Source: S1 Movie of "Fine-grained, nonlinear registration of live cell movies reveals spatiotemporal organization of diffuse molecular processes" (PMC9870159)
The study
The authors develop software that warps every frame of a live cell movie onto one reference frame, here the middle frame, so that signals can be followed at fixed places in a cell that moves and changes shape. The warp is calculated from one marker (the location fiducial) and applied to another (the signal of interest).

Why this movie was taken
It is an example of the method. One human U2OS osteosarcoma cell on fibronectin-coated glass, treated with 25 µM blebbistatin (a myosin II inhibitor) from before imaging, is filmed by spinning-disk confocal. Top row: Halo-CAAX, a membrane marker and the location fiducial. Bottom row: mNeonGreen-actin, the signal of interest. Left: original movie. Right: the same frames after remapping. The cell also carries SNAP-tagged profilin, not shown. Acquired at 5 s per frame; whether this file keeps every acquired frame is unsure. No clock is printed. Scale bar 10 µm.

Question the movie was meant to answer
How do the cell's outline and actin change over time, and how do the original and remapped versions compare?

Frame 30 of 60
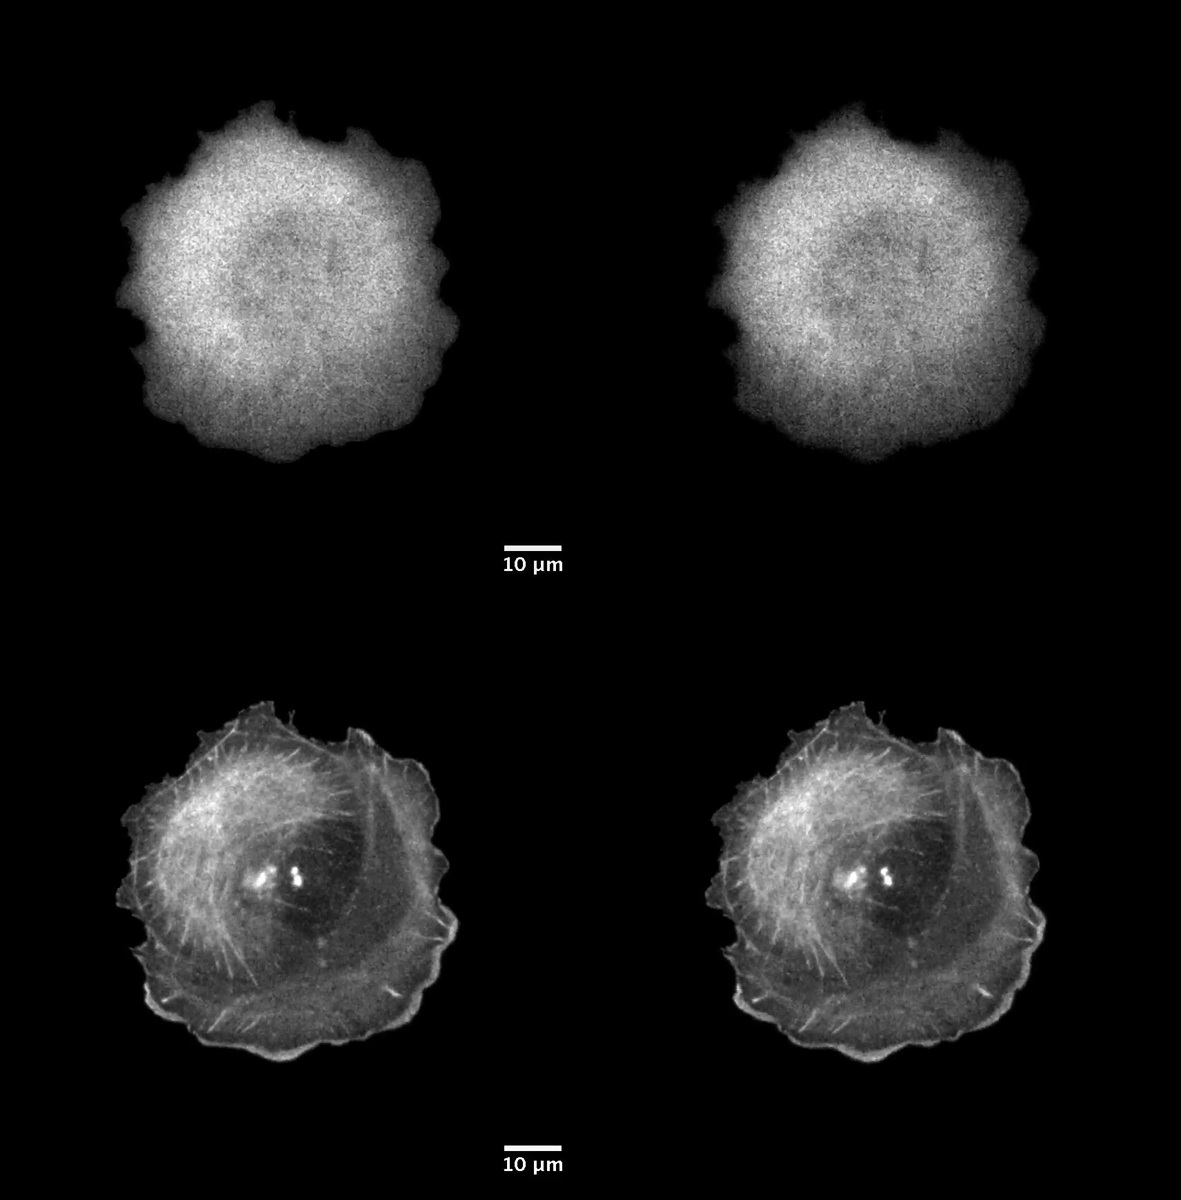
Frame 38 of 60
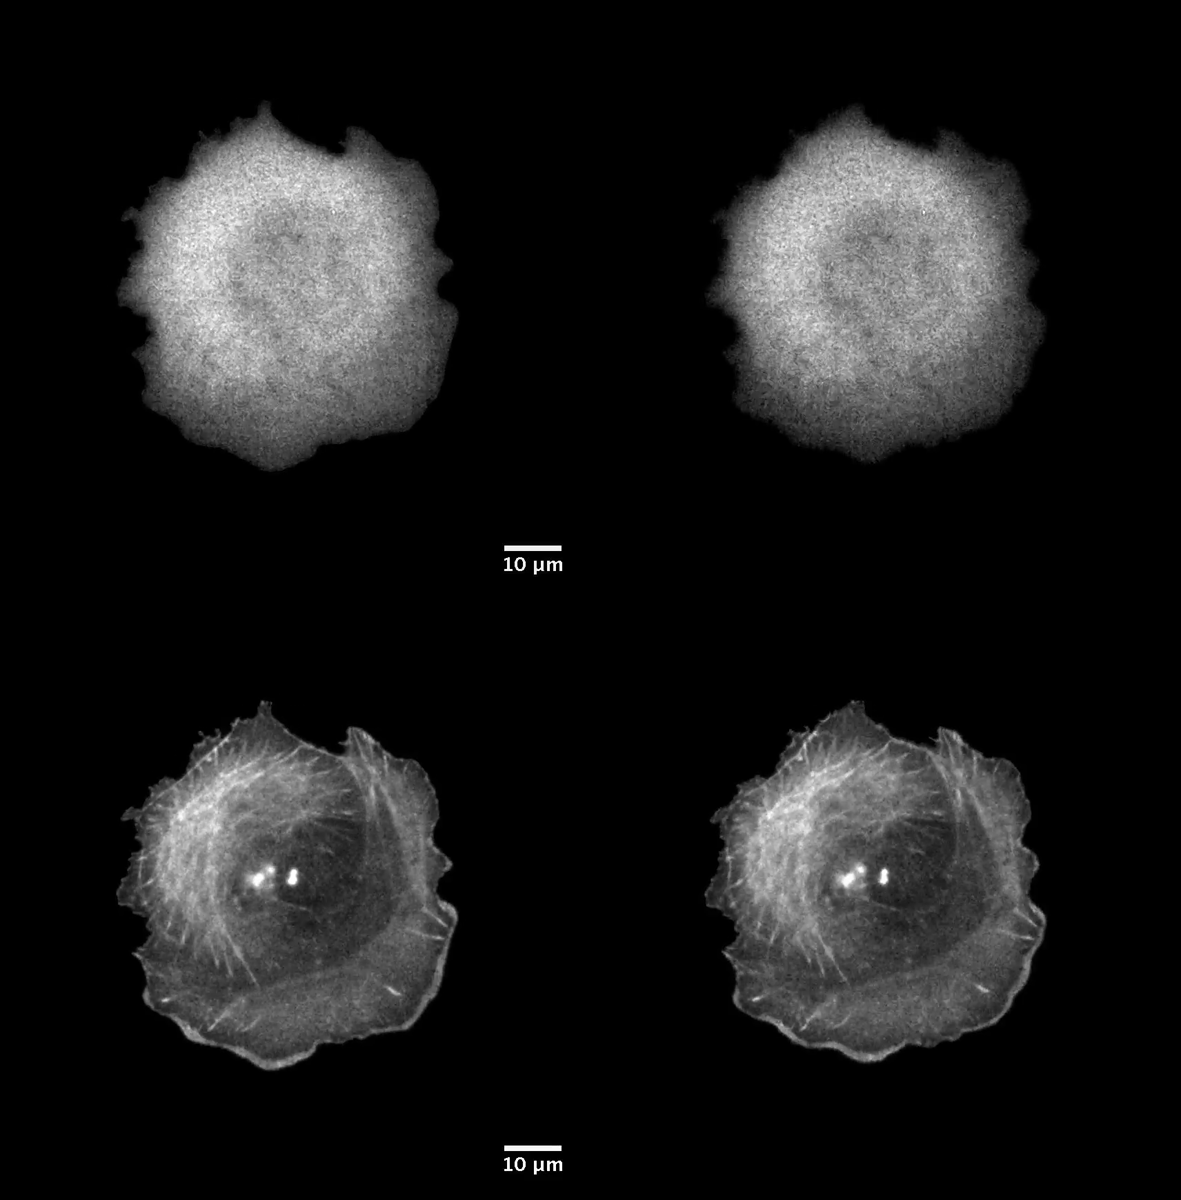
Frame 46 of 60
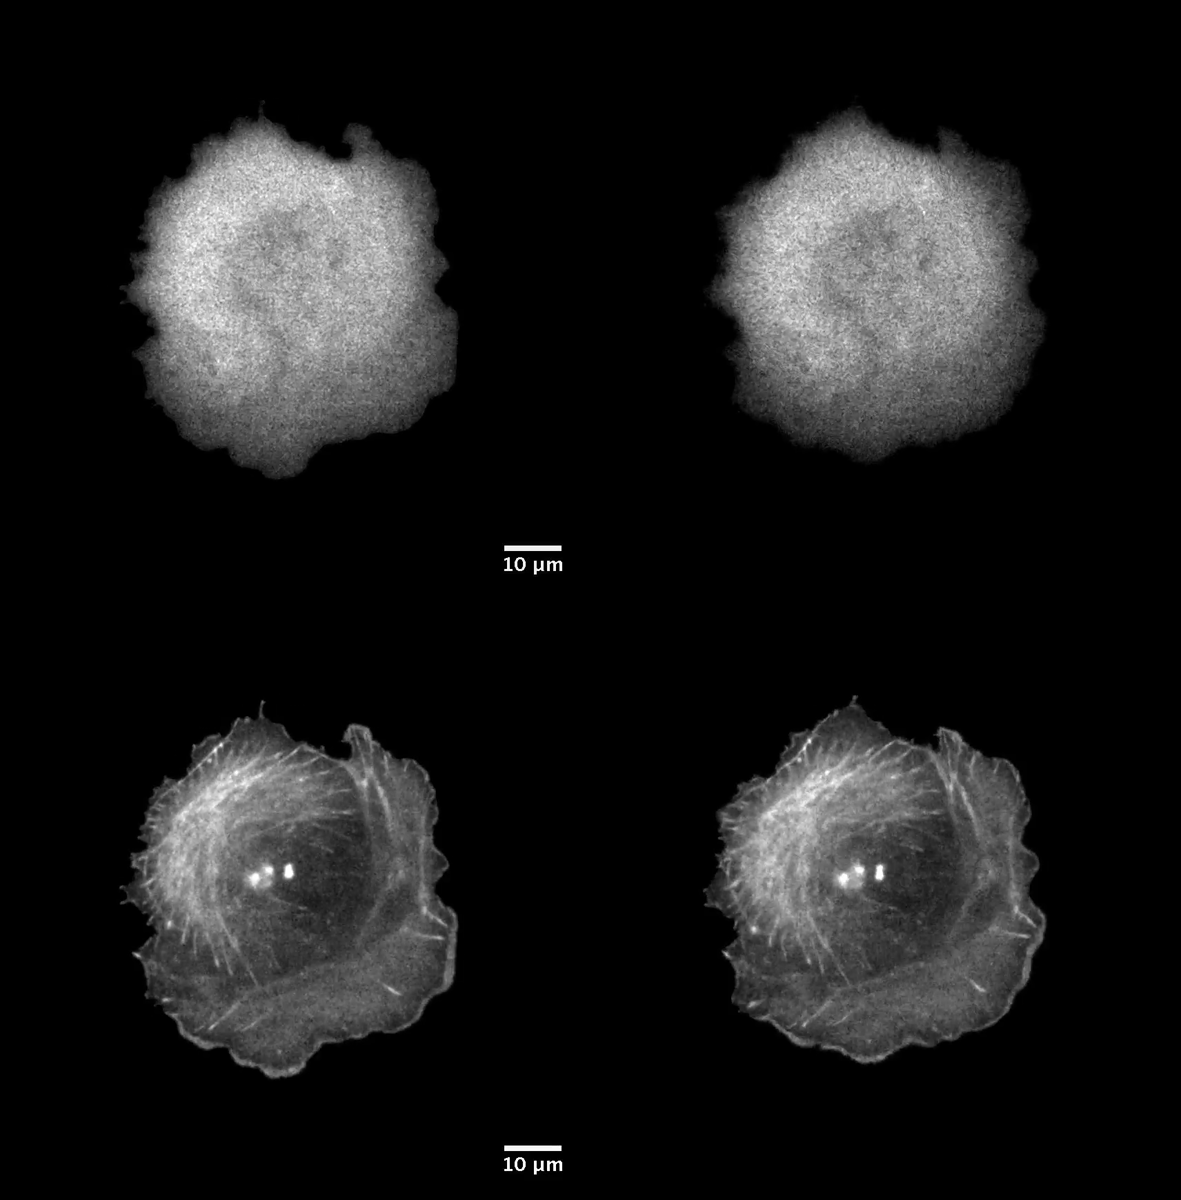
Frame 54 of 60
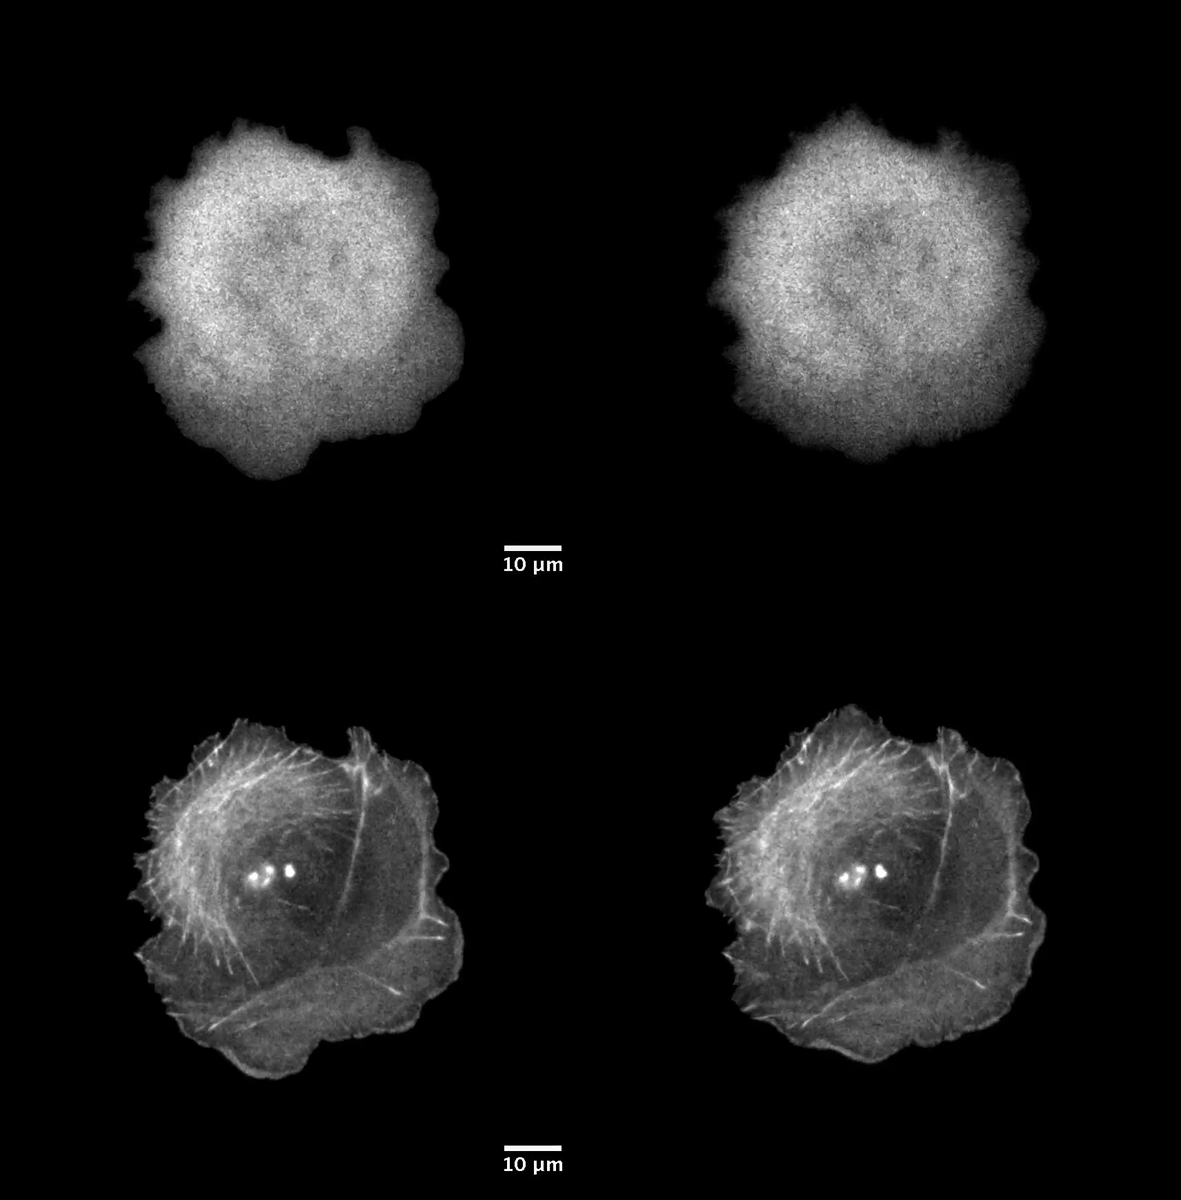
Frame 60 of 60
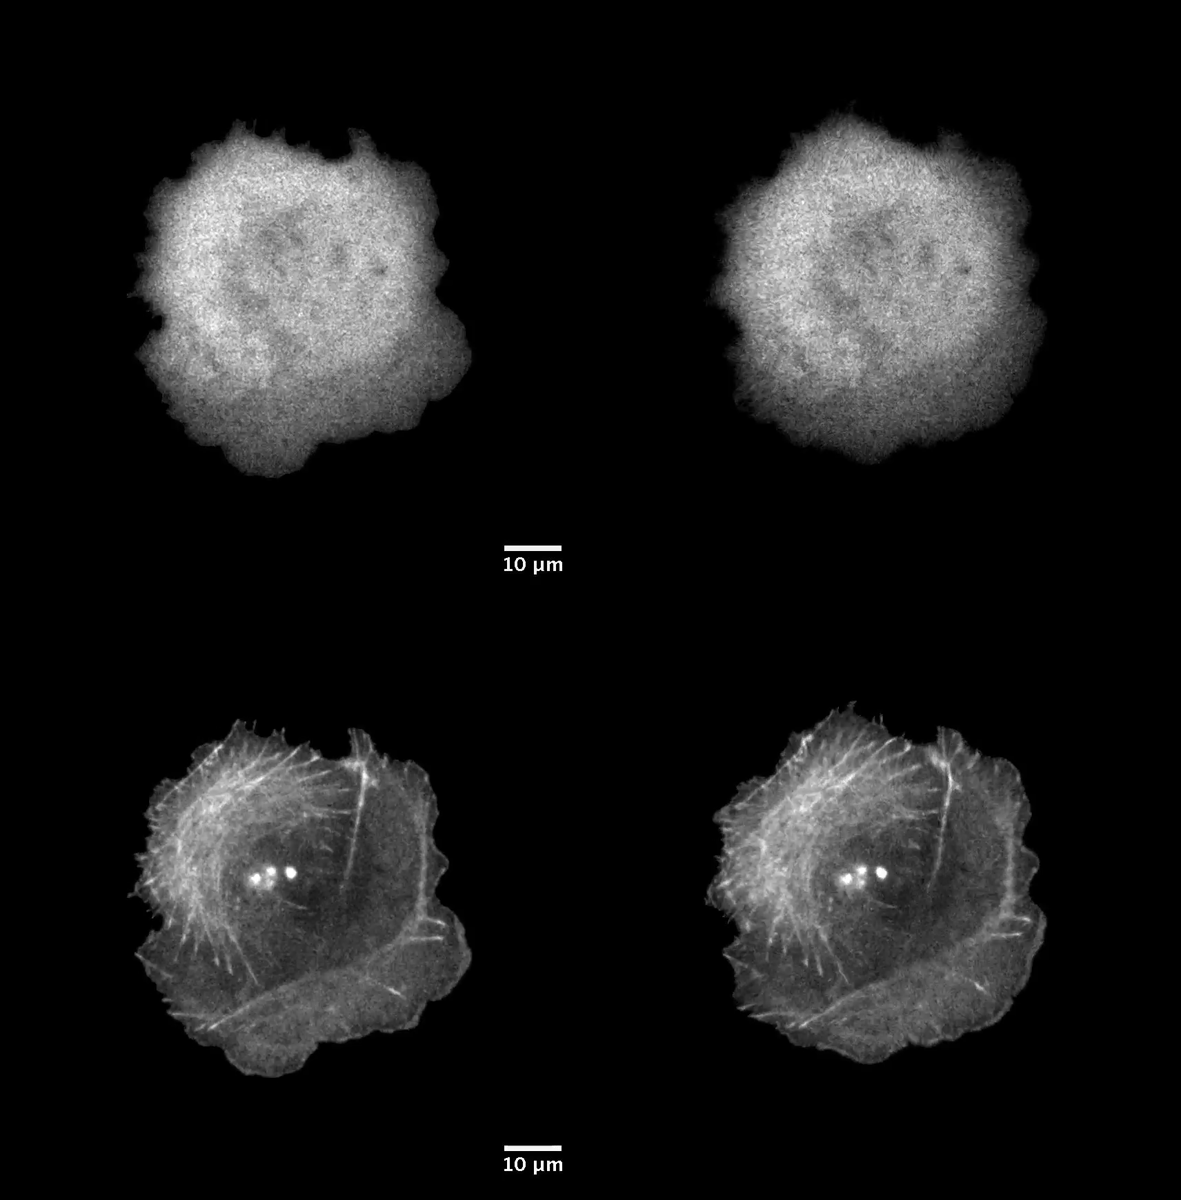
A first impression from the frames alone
An outward-bowed actin strand tightens into a straight chord and then stops. Seen: a diffuse strand bowed toward the right margin separates from the marginal band, moves inward mostly over frames 46-51, becomes one sharp straight cable hinged at the shoulder, and hardly moves afterwards. Inference: material carried by uniform inward flow should keep moving or bow inward. Stopping on reaching a straight line looks more like a line under tension between two attachments, which is unexpected with myosin II suppressed. My notes treated this mainly as flow. Later fading from the lower end without recoil argues against high stored tension, so crosslinker-driven bundling or weak residual motor activity are both open. Known: blue light can inactivate blebbistatin.

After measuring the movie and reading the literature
Bowed actin strand sweeps inward and straightens
In one cell treated with a myosin II blocker, two bowed actin strands in turn swept inward from the margin and slowed beside the nucleus, but only the second (1 of 2) became a straight bright cable; what pulled or halted it was not tested.

What makes this cable straight cannot be tested in these movies: nothing was cut, myosin was not imaged, and the drug's activity is unknown. The pattern comes from one cell, in which two strands swept inward and one became straight.

As this U2OS cell polarises in blebbistatin, a bowed actin strand peels from the band along its right margin, crosses toward the nucleus and becomes a single bright cable rooted at the shoulder. In the unwarped panel its middle travels about 1 µm per frame, peaking at 1.5, then slows to 0.0-0.5 as its bow falls from about 1.9 to below 0.6 µm in most frames. S7 shows the same event about three times more finely, and there slowing and straightening coincide within one or two frames. Drift, splicing and saturation do not explain it.

Several measurements count against the first reading. The cable does not stop: all of it creeps on, by 5-8 S7 pixels after straightening, the lower end slightly more, so the shoulder is not a fixed hinge. It may also re-bow slightly late in S7. An earlier strand, frames 20-36, slowed within about 2 µm of the same place while still bowed by 1.3-1.8 µm, and its middle then moved back outward. Straightness is therefore not needed for slowing. The membrane marker places the nuclear shadow's edge near both halting places at mid-height, though not reliably lower down. Slowing at the nucleus or cell body is a serious rival, about 35%.

One addition favours remodelling over uniform flow: S7 kymographs show the strand overtaking and absorbing a slower one. Merging would explain the sharper, brighter cable. I hold fusion, bundling and straightening, perhaps under modest tension, at about 50%. Residual or light-recovered myosin II, crosslinkers, and displacement of the ends remain open. My test of the surrounding actin's motion was inconclusive.

The cable is visible in Figs 1b and 7b, but the passages I read do not mention it. Figs 2-6 and the supplementary figures were not opened. The nearest result I opened, PMC3396643, reports arcs moving inward and becoming thicker and straighter after blebbistatin washout; PMC4714978 reports arcs fusing into straight stress fibres in U2OS. What is left is one instance with the drug nominally present: a new case of a known kind, of modest interest. The one independent actin movie, an unpolarised cell, showed no such cable in seven frames. A myosin light chain channel with a photostable inhibitor, plus laser cutting, would decide.

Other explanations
(a) Inward flow slowing at the nucleus or cell body, about 35%. FOR: the CAAX shadow's right edge is at x about 345 at y 845-875; 2 of 2 strands slow nearby, at mean x about 357 and 347, and event 1 by eye follows the nuclear outline. AGAINST: event 2 is straight rather than curved round the nucleus and slows as it straightens (n=1). At y 890-920 the edge is not reliably located (314-319 or 372), so contact is untested. Both explanations may hold together.
(b) Uniform network flow, about 10%. Two strands moved at different speeds and merged, which argues against it. The first reader's decisive test, surrounding actin moving and stopping with the cable, could not be settled: fixed structures or the strand itself dominate the windows, although the method did recover the strand's motion (-1.67 px/frame).
(c) Fold or focal-plane change, about 5%. Continuous tracks and stable neighbours argue against it; no z-stack.
(d) Blue light inactivating blebbistatin: a possible force source, untested.

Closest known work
PMC3396643 (opened, passages read), the nearest: in REF52 cells after blebbistatin WASHOUT, concave-edge actin arcs move retrogradely, 'becoming thicker and straighter on the way', into stress fibres, with myosin light chain in the arcs. Same: an arc moves inward, thickens, straightens. Differs: drug removed there, nominally present here; arcs form at concave edges there, whereas this strand bows outward.
PMC4714978 (opened, passages read): in U2OS, transverse arcs fuse during centripetal flow into thick straight ventral stress fibres. Same cell line, fusion and straightening; differs in having active myosin II.
PMC8319318 (abstract opening only): anillin can contract actin rings without a motor; shows possibility only.
PMC7877910 (abstract opening only): cortical stress fibres form preferentially beneath the nucleus.
LEFT AS NEW: one instance of such straightening with blebbistatin nominally present. The Lomakin protocol paper was not found in two searches, so it may already show this.

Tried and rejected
Texture-correlation flow beside the cable: inconclusive. First S7-to-S1 time matches using the bar scale failed, and one repeat returned nothing; a fitted scale worked, though it was still improving at the largest value tried, 0.65. Full-length sagitta for event 2 after f53 is unreliable because the lower end fades (readings to -15.6 px), so the upper chord was used. 'Stops' and 'hinged at a fixed shoulder' rejected: the whole cable creeps on. Nuclear edge at y 890-920 not located. Searches for motor-free straightening of arcs in blebbistatin found no direct match, which is not proof of absence.

